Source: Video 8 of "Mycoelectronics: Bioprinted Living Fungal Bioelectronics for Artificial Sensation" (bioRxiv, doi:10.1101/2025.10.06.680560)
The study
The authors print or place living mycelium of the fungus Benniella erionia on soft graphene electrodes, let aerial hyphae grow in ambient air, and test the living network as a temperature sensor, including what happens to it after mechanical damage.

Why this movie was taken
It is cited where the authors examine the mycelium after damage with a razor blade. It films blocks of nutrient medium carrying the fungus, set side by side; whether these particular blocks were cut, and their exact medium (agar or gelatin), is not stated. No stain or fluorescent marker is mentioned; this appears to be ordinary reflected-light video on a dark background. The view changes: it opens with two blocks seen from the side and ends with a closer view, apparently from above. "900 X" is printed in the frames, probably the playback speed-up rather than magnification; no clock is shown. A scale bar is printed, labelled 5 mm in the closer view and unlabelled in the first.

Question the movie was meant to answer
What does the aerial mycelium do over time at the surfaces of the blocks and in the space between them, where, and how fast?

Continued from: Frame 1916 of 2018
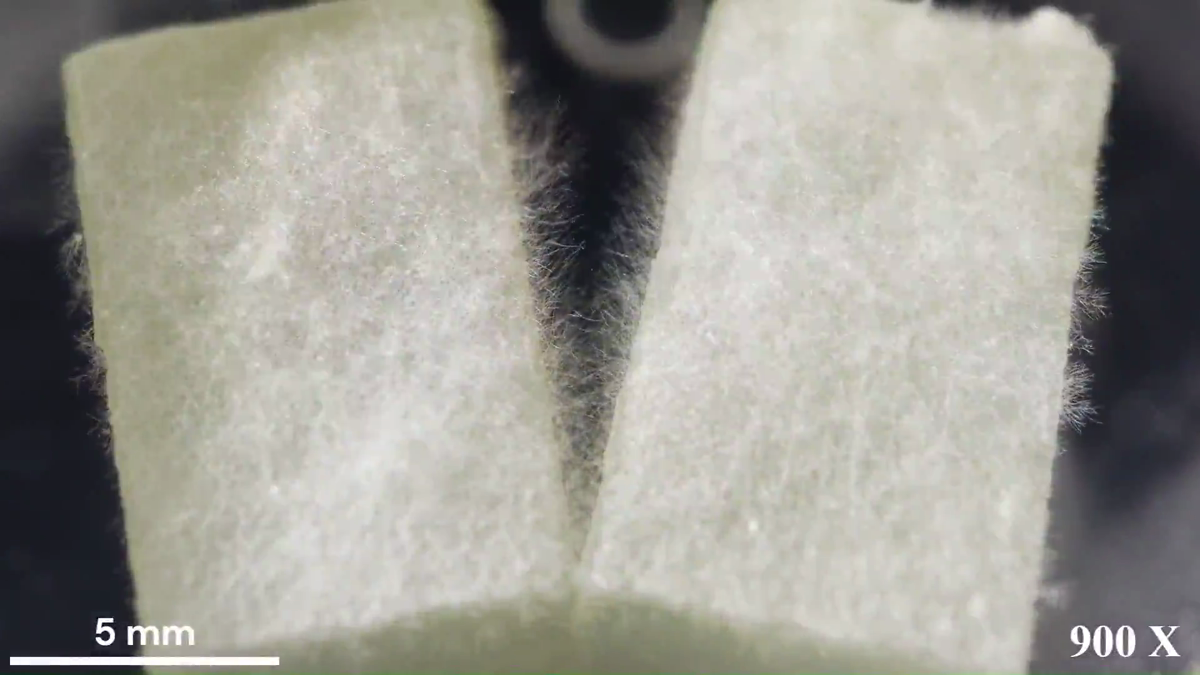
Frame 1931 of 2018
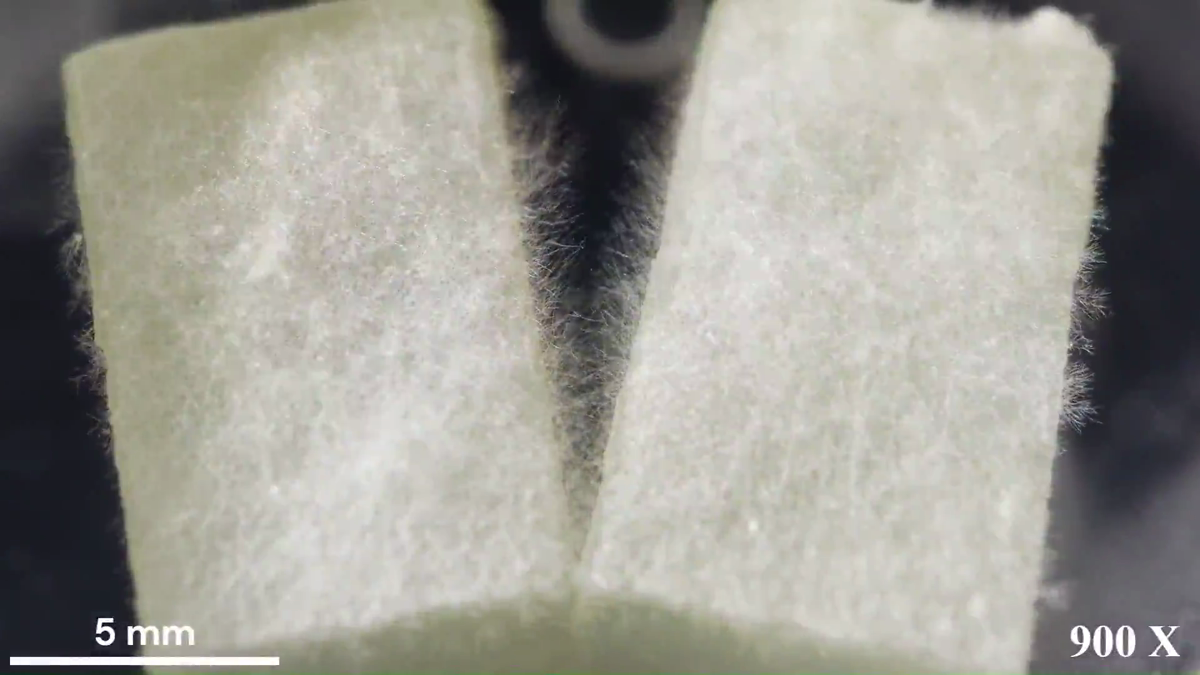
Neither network grows measurably here, and the meeting point in the wedge stays where the gap is about 2 mm wide. The interval is only about 7.5 minutes if 900 X and 30 frames per second hold. At the recent pace of about 0.2 mm per hour, tips would add less than 0.03 mm, too little to resolve, so slow extension and a full stop look the same.

The stillness does exclude fast growth. At the 1.2 mm per hour of the side views, hyphae would have gained about 0.15 mm, which should show on isolated fibres. Individual strands in the gap and tufts on the outer edges instead keep their length and direction, which fits the slow pace already measured in this wedge but does not show any further slowing. The mesh near the meeting point still brightens very slightly, so the record is not frozen. Growth toward the viewer would be missed.

The fringes neither droop nor mat together, so these aerial hyphae remain mechanically supported. Contact and fusion are still unproven.

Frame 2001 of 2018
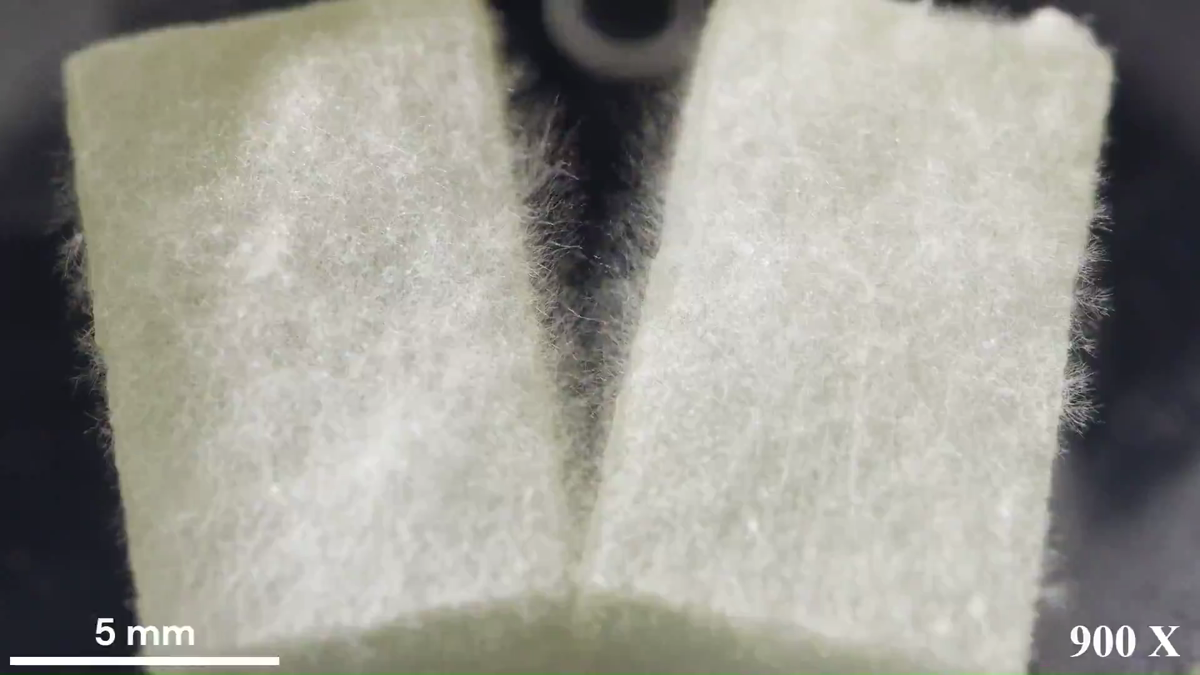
Both networks are still adding aerial hyphae to the gap, slowly and unevenly, rather than stopping. About 35 minutes pass if 900 X and 30 frames per second hold. Where the gap is 2–2.7 mm wide, the fringes gain roughly 0.1–0.2 mm from each edge, or about 0.2–0.3 mm per hour, similar to the previous two hours. The dark midline there keeps filling with fine fibres, and the mesh across the 2 mm gap thickens. Toward the open end, new fibres also veil the space beside one block.

Other places barely change. The strands already crossing the narrower gap hold their length and direction, the longest tufts near the open end on the other block stay put, and the outer tufts gain under 0.1 mm. Growth is therefore concentrated in the gap, which fits moister air or better supply there, although both are guesses and a neighbour's influence is not excluded.

The pace remains well below the 0.7–1.2 mm per hour of most side-view fronts. Fibres do not droop or retract, so the bridge stays supported. The thinly colonised corner has not filled in, and contact, fusion and electrical continuity remain untested here.

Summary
*Benniella* mycelium probably draws water and nutrients from the medium to feed aerial hyphae, which extend at their tips into air. Times assume 900 X and 30 frames per second.

Three separate sequences share one pattern: a quiet start of about half an hour, then outgrowth mainly from established felt. In the first, a sparse halo advanced at roughly 0.4–1.1 mm per hour, with the first block slowing to about half its earlier rate. Haze spanned the gap by frame 621, about 4 hours after frame 121. In the closer side view, fibres first stood off the felt after about 30 minutes (between frames 731 and 786), and fronts then advanced at 1.0–1.2 mm per hour. Their fringes converged by frame 1136 (3.6 hours) and interleaved by 1256, when the pace was 0.7–0.9 mm per hour.

In the wedge, tufts emerged after about half an hour. Bridging began where the blocks were closest, reaching a gap just over 1 mm wide by frame 1676 and nearly 2 mm by 1916. The fringes lengthened at only about 0.2–0.3 mm per hour while thickening, and were still filling the gap at frame 2001.

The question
The movie answers this partly. Where and roughly how fast is fairly clear: aerial hyphae leave the felt and its edges while most visible medium faces stay bare (frames 121–621, 701–1256). Fronts advance at about 0.4–1.2 mm per hour in side views, but wedge fringes reach only about 1 mm in under 6 hours (1336–2001). Fringes span narrow gaps first (1676, 1916), which similar outgrowth from both edges explains without attraction.

It does not show whether opposing hyphae touch, fuse or restore electrical continuity. Rates depend on the assumed playback speed, and whether these blocks were cut remains unstated.

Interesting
First, visible growth pauses for a similar time, about half an hour, at the start of every sequence. Hyphae may be sealing damage, restoring turgor or forming new tips. In another non-septate fungus, *Rhizopus stolonifer*, the first 500 µm of a severed hypha keeps growing, while the region behind it is severely slowed [PMC7138781], so loss of tips could cause such a lag. The pause is fairly certain, its cause a guess. Undisturbed, moved and freshly cut blocks could be compared with tip imaging.

Second, the wedge's gap fringes start close to an hour before outer tufts and later lengthen faster: about 0.3–0.4 mm against 0.2 mm between frames 1681 and 1916. Trapped humidity could favour both. I am moderately sure of the order, less of the reason, because the background behind the outer edges is uneven and the denser gap mesh is easier to see. Controlled humidity and a non-living neighbouring block would separate moisture from signals between networks.

Third, some outgrowth appears away from thick felt: fibres beside an outer wall in the first sequence, haze deep in the gap by frame 1256, and tufts on one wedge block's thinly felted outer margin, although its corner stays nearly bare. Hyphae inside the medium or on hidden sides may therefore supply outgrowth, qualifying the idea that surface felt alone does. The tufts are clear, their origin is not. A cell-wall stain, sections and side imaging could trace it.

